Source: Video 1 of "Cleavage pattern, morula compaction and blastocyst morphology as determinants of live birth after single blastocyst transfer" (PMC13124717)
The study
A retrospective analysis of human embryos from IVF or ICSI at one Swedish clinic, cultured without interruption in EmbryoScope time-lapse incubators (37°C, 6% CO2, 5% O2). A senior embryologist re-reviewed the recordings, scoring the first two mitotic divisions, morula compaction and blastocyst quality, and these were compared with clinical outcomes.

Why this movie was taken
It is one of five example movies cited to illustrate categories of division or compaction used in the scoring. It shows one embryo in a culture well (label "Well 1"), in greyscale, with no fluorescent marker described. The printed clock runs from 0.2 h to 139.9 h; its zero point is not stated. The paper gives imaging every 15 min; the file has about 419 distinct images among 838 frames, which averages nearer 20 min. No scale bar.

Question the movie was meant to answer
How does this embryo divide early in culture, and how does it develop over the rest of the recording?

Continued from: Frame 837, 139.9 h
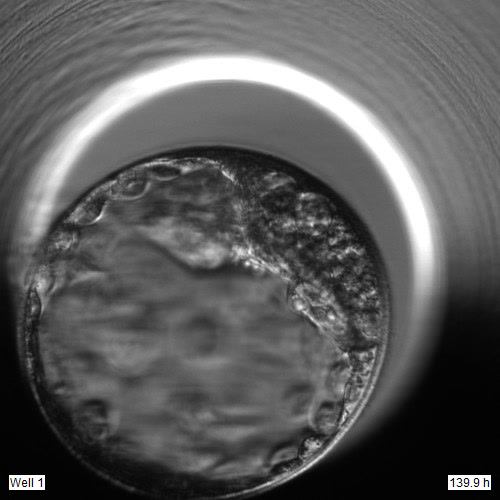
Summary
A fertilized human egg divides on stored maternal supplies, then its cells must adhere, seal and pump fluid to build a blastocyst. Here two pronuclei were touching by 11.6 h and gone by 28.5 h, and the zygote had become two somewhat unequal blastomeres by 31.1 h. At 42.1–42.5 h the larger blastomere split directly into three while the smaller made two, giving about five cells; a tripolar spindle is the probable cause. A burst of divisions at 55.9–57.2 h, with the largest cell probably following at 59.6–59.9 h, gave nine or ten cells. A long pause then overlapped the usual period of embryonic genome activation.

Only part of the embryo compacted, at about 87–90.5 h. That group formed a cavity near 100–103 h, lost it by 104.3 h and regained it by 104.6–105.0 h. Its probable trophectoderm then expanded the blastocyst and thinned the zona, presumably by ion-driven water inflow, through repeated contractions. Large granular blastomeres, traceable largely to the three-way division, stayed outside, pressed against the zona. At 139.9 h the blastocyst was expanded but unhatched.

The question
The movie answers the question clearly for overall course and partly for mechanism. The first division gives two cells (31.1 h), but the second is abnormal: the larger blastomere cleaves directly into three, so the embryo goes from two to about five cells (41.8, 42.1 and 42.5 h). Compaction is partial (95.6 h), a cavity is established by 105.0–108.6 h, and an expanded blastocyst with excluded cells follows (123.0–139.9 h). Of 835 time-lapse blastocysts in another study, all with abnormal early cleavage had come from partly compacted morulae (PMC10772106), so this pairing is typical. Single-plane views leave later cell counts, some lineages, inner cell mass quality and hatching uncertain. Spindles and chromosomes cannot be seen, and one embryo cannot show how such divisions affect clinical outcome.

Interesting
First, compaction seems to sort cells by ancestry. Two round excluded cells can be followed back to one three-way product and the large excluded cell to another, while the compacting group lies where the evenly dividing blastomere's descendants were. Exclusion is fairly certain, being clearest when the cells round up separately at 137.9 h; full sorting is likely but overlap could hide exceptions. In other embryos, excluded cells often had many chromosomes missing (PMC5575028); here that is a guess. Multi-plane lineage tracing and single-cell sequencing of excluded and incorporated cells, in embryos donated for research, would test it.

Second, the blastocyst repeatedly loses volume and refills, often within about two hours. The volume changes are well supported because the zona thickens and thins with them; whether contraction or junctional leakage starts them is unknown, and the mechanism is unsettled in other work too (PMC10546075). Actomyosin and tight-junction imaging, a dextran leak assay, and myosin or sodium-pump inhibition could separate these.

Third, a vesicle recurs outside the zona along one stretch from 122.6 h, and at 124.2–124.9 h a narrow band crosses the thickened zona at its base. It is probably trophectoderm or fluid bulging through a small channel; confidence is moderate, because blur could imitate the band. Focal stacks with membrane and zona labels, plus records of any zona opening or injection site, would help.

